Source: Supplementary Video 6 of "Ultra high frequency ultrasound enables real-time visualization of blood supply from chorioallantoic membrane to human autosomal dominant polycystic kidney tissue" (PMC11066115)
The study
The authors graft pieces of human kidney containing microcysts, from patients with autosomal dominant polycystic kidney disease (ADPKD), onto the chorioallantoic membrane (CAM) of fertilised chicken eggs, and use ultra high frequency ultrasound to study how the graft is supplied.

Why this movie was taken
It is the day 5 recording (label "Day 5") of a daily series over 7 days after grafting. Imaging is label-free B-mode at 71 MHz (about 30 µm resolution), without contrast agent or Doppler, through saline placed on the CAM; acquired clips were 6 s long. Left: the ultrasound recording. Right: "virtual angiography" inside the green box, the running average of absolute differences between successive frames, so pixels that change are bright; blood flow is the intended source, but other movement can also contribute. Annotations made manually or semi-automatically are overlaid at right: cyan lines, microvessels; red areas, larger CAM vessels. The scale at the right of each panel gives depth in mm. Playback speed is not stated.

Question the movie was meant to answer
Is blood flow detectable in and around the graft on day 5, and where?

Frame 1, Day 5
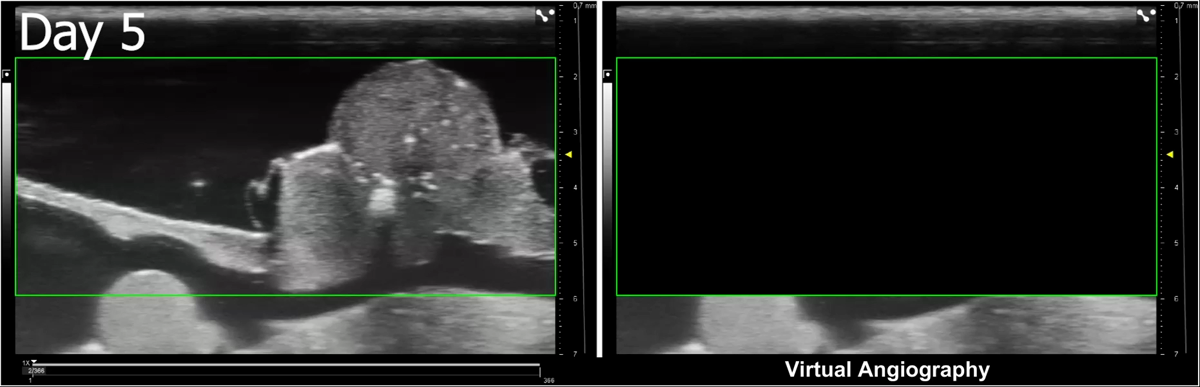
A piece of human ADPKD kidney, cut off from its own circulation, is living on the chorioallantoic membrane, the chick embryo's breathing organ. The CAM's mesoderm carries arteries and veins that feed a dense capillary plexus beneath the chorionic epithelium. A graft this thick, a speckled dome roughly 3 mm across, cannot be fed to its core by diffusion, which generally supports only the outer few hundred micrometres. Its interior would need chick blood, delivered by ingrowing vessels or by host vessels joining the kidney's surviving ones.

By day 5 the graft sits firmly in the membrane: the CAM, a sheet a few tenths of a millimetre thick at a distance, swells to more than 2 mm in a collar around the graft's base. That thickening probably reflects oedema, stromal growth and new vessels, though structure alone cannot separate these. Bright points within the graft and along its base are strong reflectors, possibly mineral, gas or dense matrix; no clear, large fluid-filled cyst stands out.

The recording now tests whether moving blood, whose cells change the echo from frame to frame, reaches the collar and the graft. The angiography box is still empty because almost no frame differences have accumulated, so it says nothing yet about perfusion.

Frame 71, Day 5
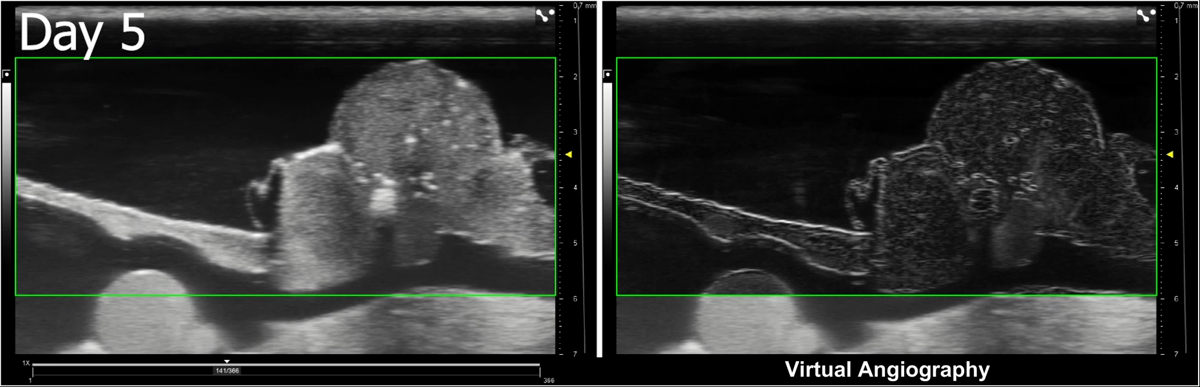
Chick blood is very probably flowing through a large CAM vessel directly beneath the graft. Frame differences there fill a rounded region nearly 1 mm across, and its speckle never returns to an earlier pattern, as expected when red cells constantly reshuffle the echo inside a lumen. Part of the thickened base I described as oedema, stroma and new vessels is therefore probably vessel lumen. A smaller, similarly filled oval in the thickened CAM away from the graft is probably another host vessel.

From the large vessel, a fainter hazy band rises past the base reflectors and climbs about 1 mm, probably into the lower graft, since it lies well inside the dome's outline. Small feeding branches are likely; the rest of the graft shows no vascular path.

The embryo's heartbeat draws the outlines of CAM and graft and the rings around reflectors. The membrane bobs and the graft rocks sideways by about 40 µm, 3.4 times per second if the clip's 366 images span 6 s. That is near 205 beats per minute, close to the 206–231 reported for incubation days 11–19 (PMC6891743). Solid graft speckle returns almost exactly after each beat, but the lumen's does not and the band's only partly.

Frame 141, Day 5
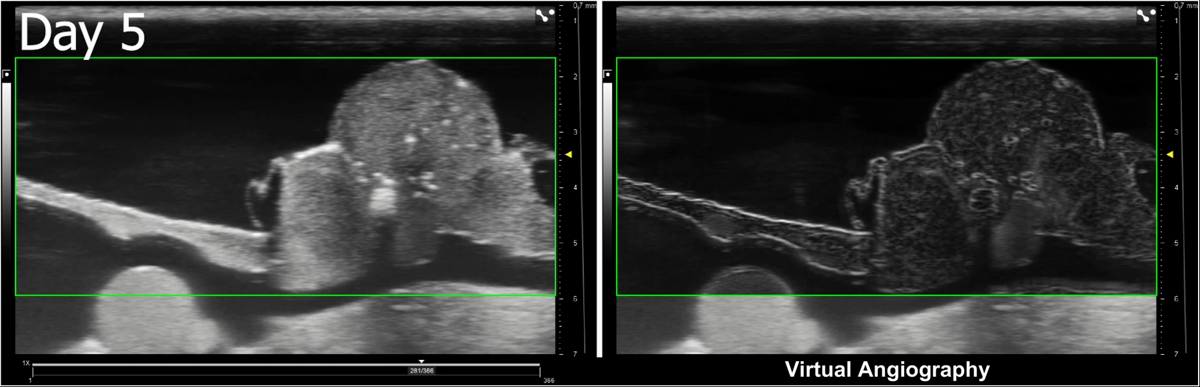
Chick blood very probably keeps flowing through the large CAM vessel under the graft. The echoes inside its lumen keep reshuffling while the bright echo at its lower wall shifts by only about 25 µm, and the averaged differences still fill it. If the clip's 366 images span 6 s, this interval covers about 2.3 s, or eight heartbeats at the rate seen in the tissue.

Below the fluid, tissue that is probably part of the embryo rises toward the graft by 0.15–0.2 mm within about 0.7 s, then sinks about halfway back and holds there, still bobbing by about 40 µm with each beat. This step is a single event on top of the pulse, so an embryo movement or amnion contraction is likelier than the heart. The graft and vessel barely follow it, so it is unlikely to explain the lumen signal.

The hazy band toward the lower graft persists and stands out a little more from its surroundings, strengthening the case for small feeding vessels there. The rest of the graft still shows no continuous path. The strong reflector at its base casts an acoustic shadow beside the vessel, so missing signal there does not mean missing flow.

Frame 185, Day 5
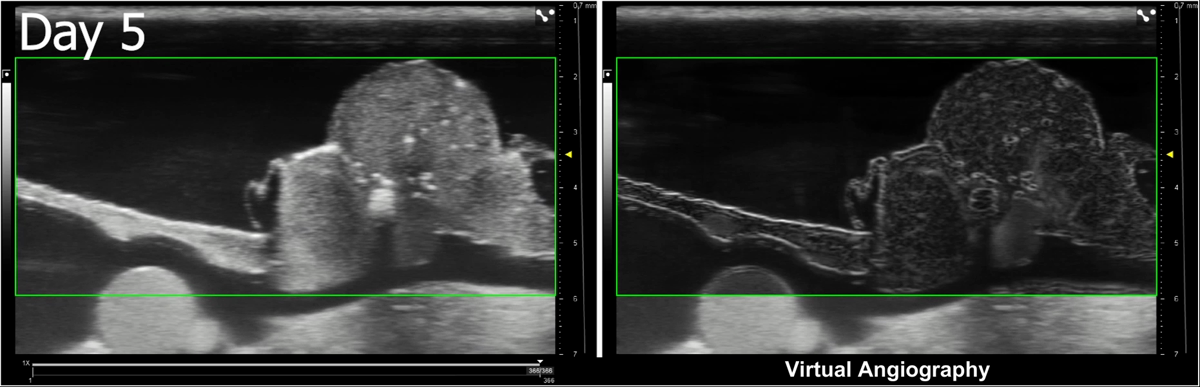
Chick blood very probably keeps passing through the large CAM vessel to the end of the clip, about 1.4 s or five heartbeats more if it spans 6 s. The echo inside the lumen changes from image to image as strongly as at the start, so flow has not stopped. The deep tissue under the graft holds its raised position and only bobs with each beat, so tissue motion still explains the lumen poorly.

The rounded body below the thin CAM, about 1.9 mm wide, fills evenly in the differences, and its speckle does not recur from beat to beat as the deeper solid tissue's does. It therefore behaves as a lumen or chamber of moving particles, perhaps a large extraembryonic vessel, though this plane cannot identify it.

The hazy band to the lower graft also holds steady, consistent with sustained flow in small feeding vessels. Elsewhere in the graft, the fine scattered differences mostly repeat with the heartbeat, so they are mainly slight motion. Host flow therefore reaches the graft's base and probably its lower part, while core perfusion remains unshown; capillaries, at roughly 10 µm, lie below the 30 µm resolution.

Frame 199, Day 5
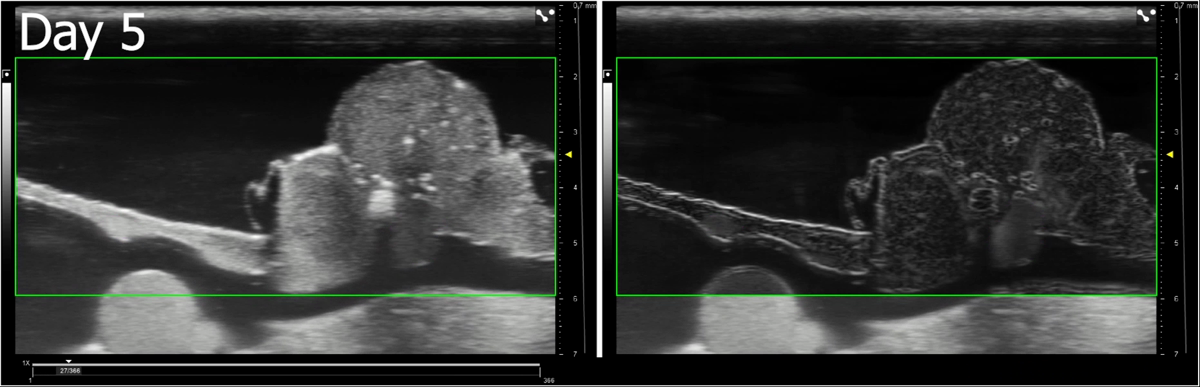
Chick blood is supplied by at least two large CAM vessels in this plane, and the authors' brief annotation as "CAM Vessel" matches both regions I had read as flow. The vessel against the graft's base measures about 0.9 by 1.2 mm, and its outline is lobed and notched rather than simply rounded. That could mean a bend, a branch point or two touching vessels cut together, which one plane cannot resolve. The second, about 0.7 by 0.35 mm, makes the thin CAM bulge on its underside; its flattened profile suggests an oblique cut or a compressible, vein-like vessel, though artery and vein cannot be told apart here.

The hazy band toward the lower graft is left unmarked in this annotation, so its small feeding vessels remain my inference. The clip has restarted with the accumulated average retained, so this interval adds no new flow time, and the deep tissue's altered position at the restart is not a net movement.

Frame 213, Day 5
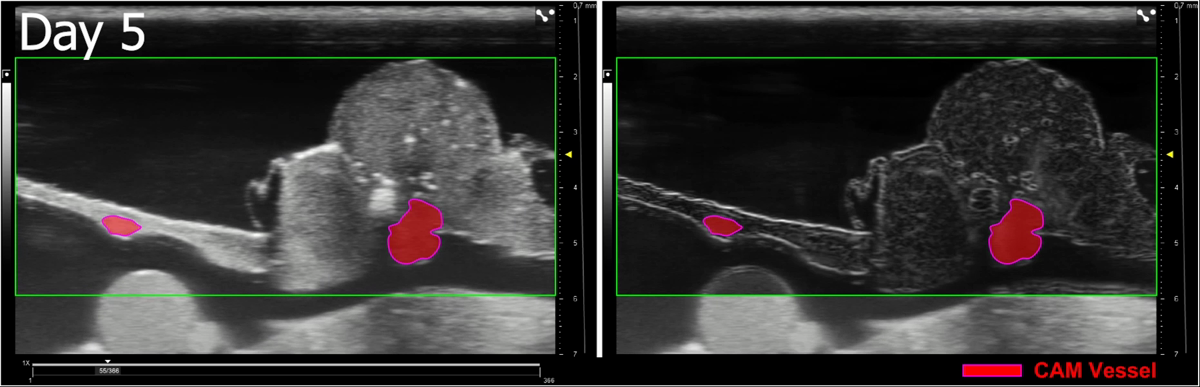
The chick's two large vessels keep their general shape over this stretch, about 0.5 s or one to two heartbeats if the clip spans 6 s. With each beat the membrane and its vessels rise and fall by a few hundredths of a millimetre and the graft rocks sideways by about as much, without net displacement. The averaged signal is carried over, so no new evidence of flow accrues.

When the CAM Vessel areas return, both vessels are seen to bulge from the membrane's underside, probably into allantoic fluid. This fits known CAM anatomy, where large arteries and veins run in the mesoderm while the exchange capillaries lie at the chorionic surface, so blood must climb through small branches to reach the graft. The larger lumen's upper lobe nearly touches the strong reflectors at the graft's base.

I had read its notch as a possible bend or branch point, but the notch sits where the collar's lower surface meets the vessel, so it may only mark that attachment. No vessel inside the graft is marked here, leaving core perfusion unshown.

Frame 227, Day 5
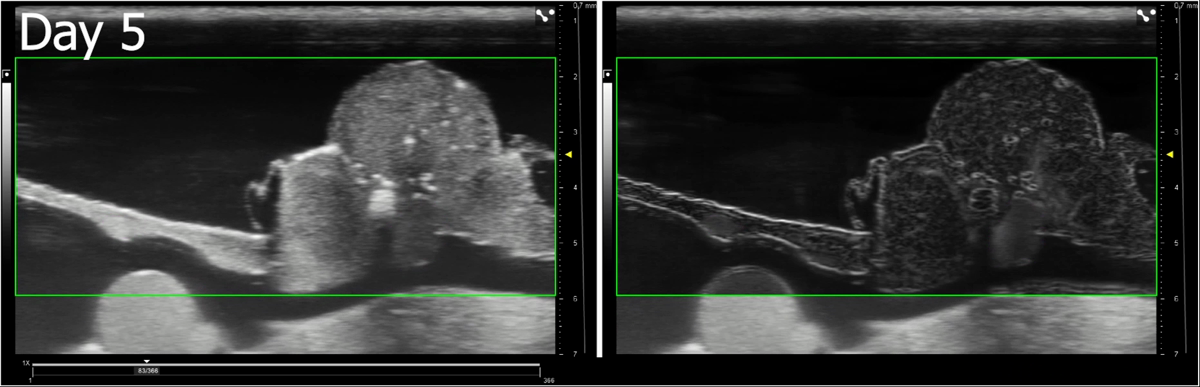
The chick's two large vessels show no net change in size or position over this stretch, roughly 0.5 s or one to two heartbeats if the clip spans 6 s. Graft, collar and membrane only rock by a few hundredths of a millimetre with each beat. The averaged signal is still carried over, so this is not fresh proof of flow.

With the annotation lifted, the vessel under the graft is seen to hold grey content, unlike the nearly black, probably allantoic, fluid below. That suits blood: red cells scatter sound strongly at 71 MHz, and chick red cells are nucleated. Tissue could look equally grey, but its speckle would return after each beat, as the graft's does and this lumen's does not. The collar's lower surface still meets the vessel at the former notch, supporting an attachment there.

The unmarked hazy band runs from near the vessel's upper end toward the lower graft, where small feeding branches would be expected, but no discrete channel is resolved. The graft's core still shows no clear vascular path.

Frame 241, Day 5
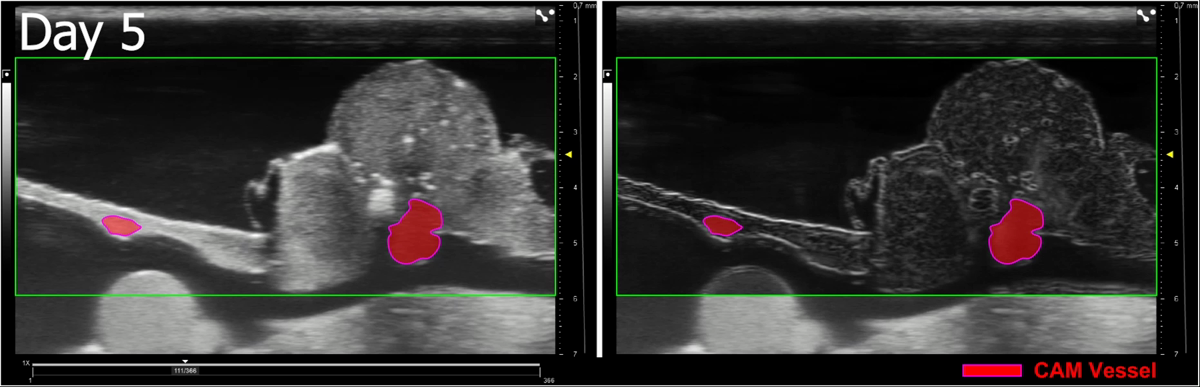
The chick's two large vessels hold their overall calibre through this stretch, about 0.5 s or one to two heartbeats if the clip spans 6 s. The beat lifts the smaller vessel's upper and lower walls together, by about 40 µm, as part of the whole membrane. No consistent change in the distance between them stands out, so this motion is not arterial distension and does not tell artery from vein. The CAM Vessel areas return in the same places and cover the same two lumens. The angiography average is still carried over, so it adds no fresh evidence of flow.

One correction: I called the signal in the larger lumen even, but it is strongest along the side of the lower lobe next to the shadow, weaker in the upper lobe and weakest on the lower lobe's opposite side. Blood might move differently there, but the strong reflectors above could also weaken the sound.

The marking again stops at the graft's base. The faint band toward the lower graft remains unmarked, and perfusion of the core remains unshown.

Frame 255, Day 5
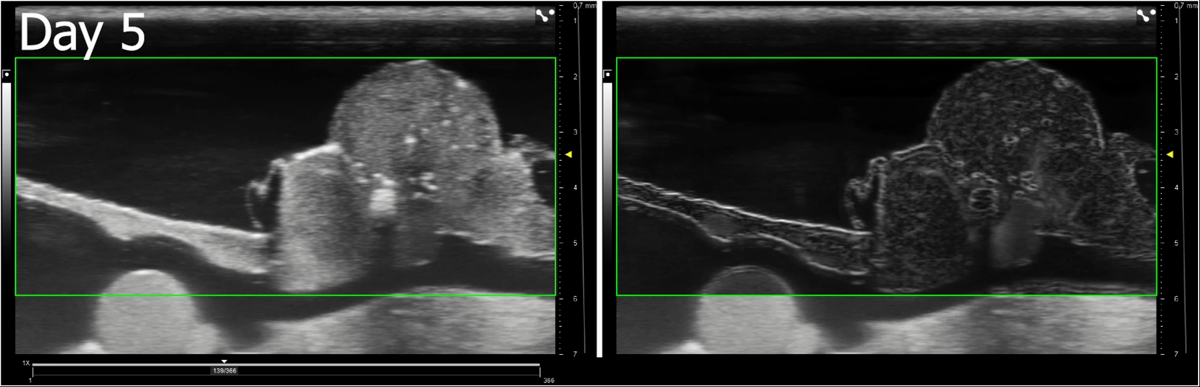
The chick's two CAM vessels keep their general calibre for about another 0.5 s, one to two heartbeats if the clip spans 6 s, while graft, collar and deeper tissue only rock slightly with the pulse. No vessel visibly opens or closes. The angiography average is still carried over, so it adds no new evidence of flow.

With the marking lifted again, the larger lumen's signal looks strongest on the side of its lower lobe nearest the large strong reflector. It is weaker in the upper lobe and weakest in the part of the lower lobe beneath it. In that weakest part the tissue echo is also somewhat dimmer, so loss of sound under the small reflectors contributes. The upper lobe's echo is about as bright as the strongest part's yet fluctuates less, so uneven flow across the lumen remains possible there. The smaller vessel, with no such reflectors above it, fills more evenly.

Host blood therefore very probably passes right against the graft's base, and the hazy band suggests that some climbs beyond it, but no resolved channel is seen crossing into the core.

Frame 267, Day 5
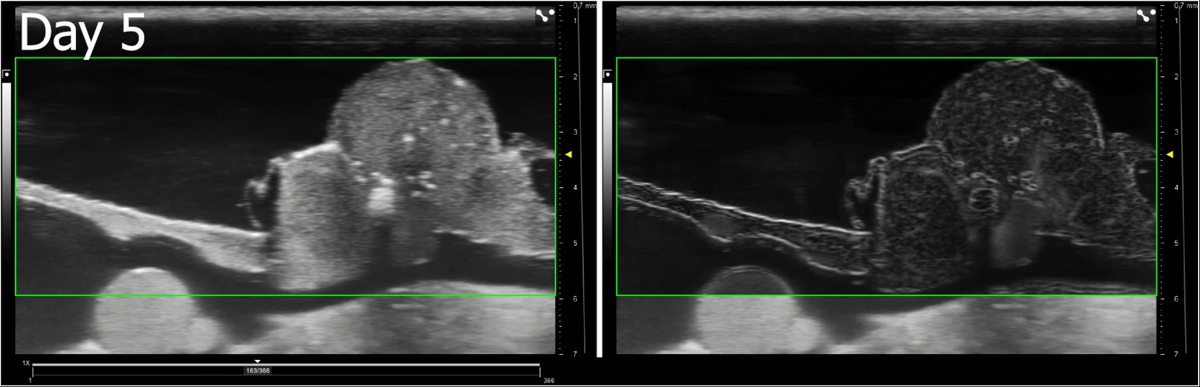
The tissue deep to the graft, probably part of the embryo, rises toward it by roughly 0.1 mm over about 0.4 s, if the clip spans 6 s. This is a replay of part of the shift described earlier, so it is not a second event. The rise goes one way for longer than one beat, whose period here is about 0.3 s, which suggests embryo movement or an amnion contraction rather than the pulse.

The graft also sits about 0.03 mm to one side of its starting position, but this is not part of that shift: it rocks sideways by about 0.04 mm and back with every heartbeat, and the interval's two ends catch different phases. This rocking is enough to draw the graft's outline and the rings around its reflectors, and to add scattered differences in its interior without any flow. Neighbouring tissue shares it and returns to its pattern each beat, so it does not easily explain the filled lumen or the faint band toward the lower graft.

The angiography average is still carried over, and core perfusion remains unshown.

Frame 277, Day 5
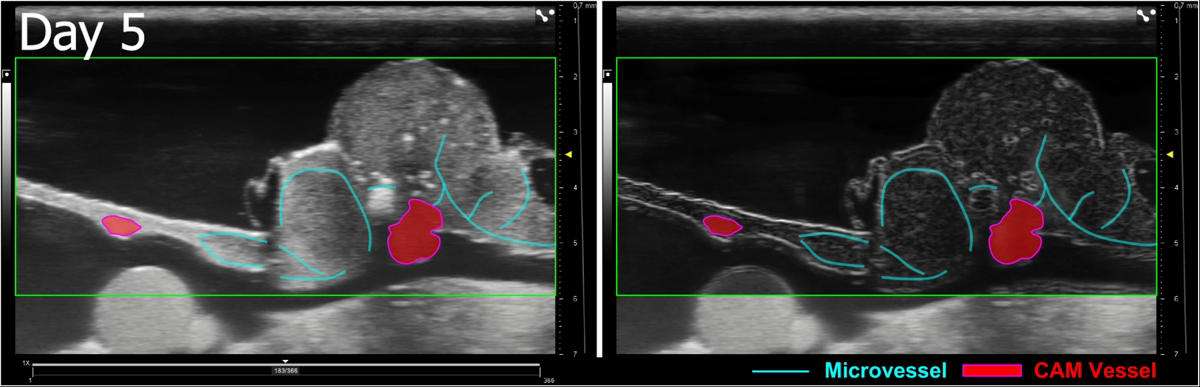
The chick's circulation is now proposed to reach the graft by a small branching tree: the authors' Microvessel lines leave the upper end of the large CAM vessel, join a trunk and fan into the adjoining collar. One branch climbs roughly 0.8 mm, probably into the lower graft. The lines follow the faint band I called unmarked, where speckle fails to recur from beat to beat, so they support my inference of feeding vessels there, although they interpret the same signal. Line width does not show calibre.

Other lines arch through the opposite collar and the neighbouring thin CAM, where small vessels may also run. The short line across the strong reflector is least secure, because the reflector's changes repeat with the heartbeat and need no flow.

Over about 0.3 s, roughly one heartbeat, graft and vessels rock slightly, so the lines are not vessels growing. The deep embryo tissue rises a further 0.08 mm toward the graft, continuing the replayed shift. Most of the dome is unmarked; its perfusion remains unshown.

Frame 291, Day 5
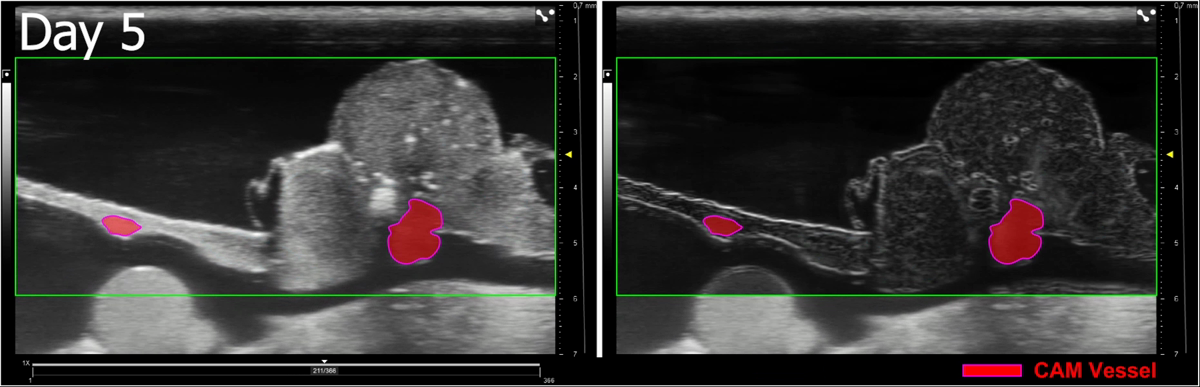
The chick's small feeding vessels are best supported above the large CAM vessel, along the band toward the lower graft. With the Microvessel lines lifted, the haze is again visible there. In the opposite collar, a fainter haze follows the arch's crown and its shoulder toward the graft, and its changes do not simply repeat with the heartbeat. A vessel skirting the tissue there would suit host supply spreading around the graft.

The arch's outer limb is less secure, because it runs close to the collar's edge, which the pulse also outlines. Beneath the lines in the lower collar and the thin CAM, the signal looks diffuse, without a distinct channel, so any vessels there are harder to trace.

Over about 0.5 s if the clip spans 6 s, graft, collar and both large vessels only rock with the beat, while the deep embryo tissue sinks by about 0.07 mm from its peak. The lines' disappearance is not vessel loss, and the carried-over average adds no new flow evidence. Most of the dome still lacks a vascular path.

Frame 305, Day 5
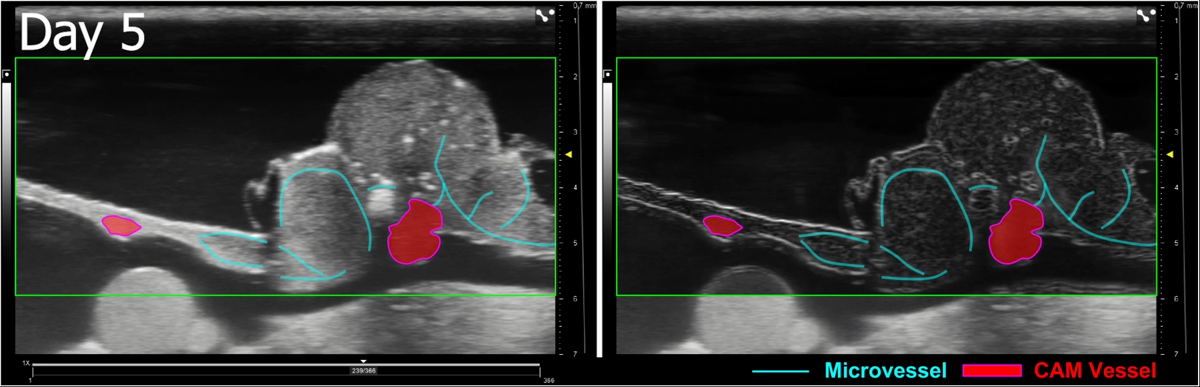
The chick's proposed supply to the graft now has two possible sources. One is the feeding tree, marked again from the upper end of the large CAM vessel. The other is the neighbouring thin CAM, where two Microvessel lines run toward the lower collar. The lower one follows a hazy streak whose changes do not repeat with the heartbeat, so a mesodermal vessel there is plausible. The upper one lies where changes do repeat, so motion could account for it. Both stop at a dark vertical gap below the folded tissue, and two collar lines begin just beyond it at nearly matching depths. The fold probably shadows the gap, so the same vessels may cross it unseen. This route remains weaker than the feeding tree.

The arch's inner limb descends toward the large vessel but stops short, so any connection would lie outside this plane or below resolution.

Over about 0.5 s, if the clip spans 6 s, the tissues mainly rock with the pulse. The lines' return is not growth, the carried-over average adds no flow evidence, and most of the dome remains unmarked.

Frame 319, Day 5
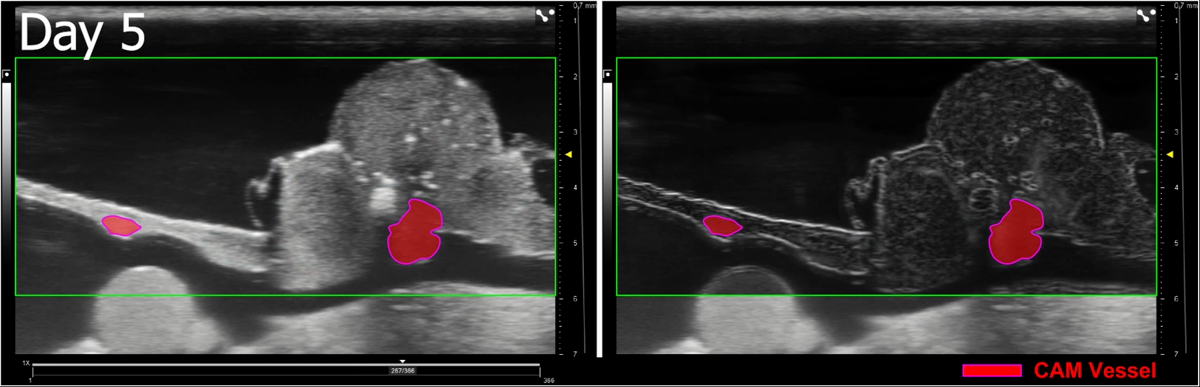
The chick's large vessels show no visible change in course over about 0.5 s, if the clip spans 6 s, and graft and membrane rock by about 0.04 mm with each heartbeat. The Microvessel lines are lifted again while the CAM Vessel areas stay, so no vessel has closed. The carried-over average adds no new evidence of flow.

The haze above the large vessel reappears toward the lower graft, keeping that route the best-supported feeder. In the thin CAM, the upper line's path looks weak: between the borders there I see only grainy tissue, and the membrane's upper surface bobs enough with the pulse to draw outlines. Along the lower line a short hazy streak lies just inside the membrane's underside. It does not repeat with the beat, so a small vessel there is plausible, though no channel wall is resolved. The membrane's swelling to about 0.6 mm near the collar may still be mostly stroma or oedema. Core perfusion of the graft remains unshown.

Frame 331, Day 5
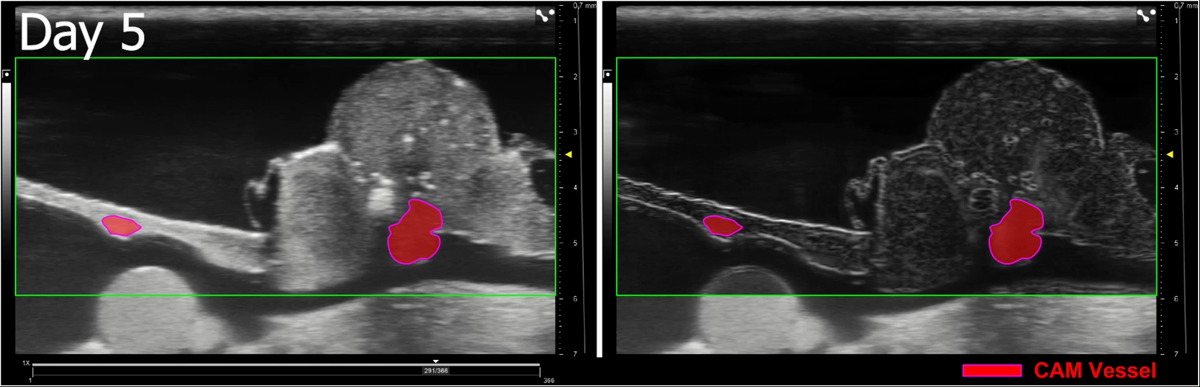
The rounded body beneath the thin CAM moves sideways toward the graft by roughly 0.05 mm over about 0.4 s, if the clip spans 6 s, while the graft moves slightly the other way. Much of this is the heartbeat, which swings the body's edges by 0.03–0.04 mm and is caught here at different phases. A smaller slow part is its return from the displacement that accompanied the deep embryo shift. This is a replay, not a new event.

The body's interior does not behave as solid tissue: its fine echoes change from image to image without repeating after a beat, much as those in the CAM Vessel lumens do. It may be a large extraembryonic vessel or a chamber of moving particles, which this plane cannot settle. Because the membrane and its vessels share only the pulse and not the slow shift, embryo movement is a poor explanation for the signal filling the vessels.

The faint band toward the lower graft remains visible without Microvessel lines. The carried-over average adds no new evidence of flow, and core perfusion remains unshown.

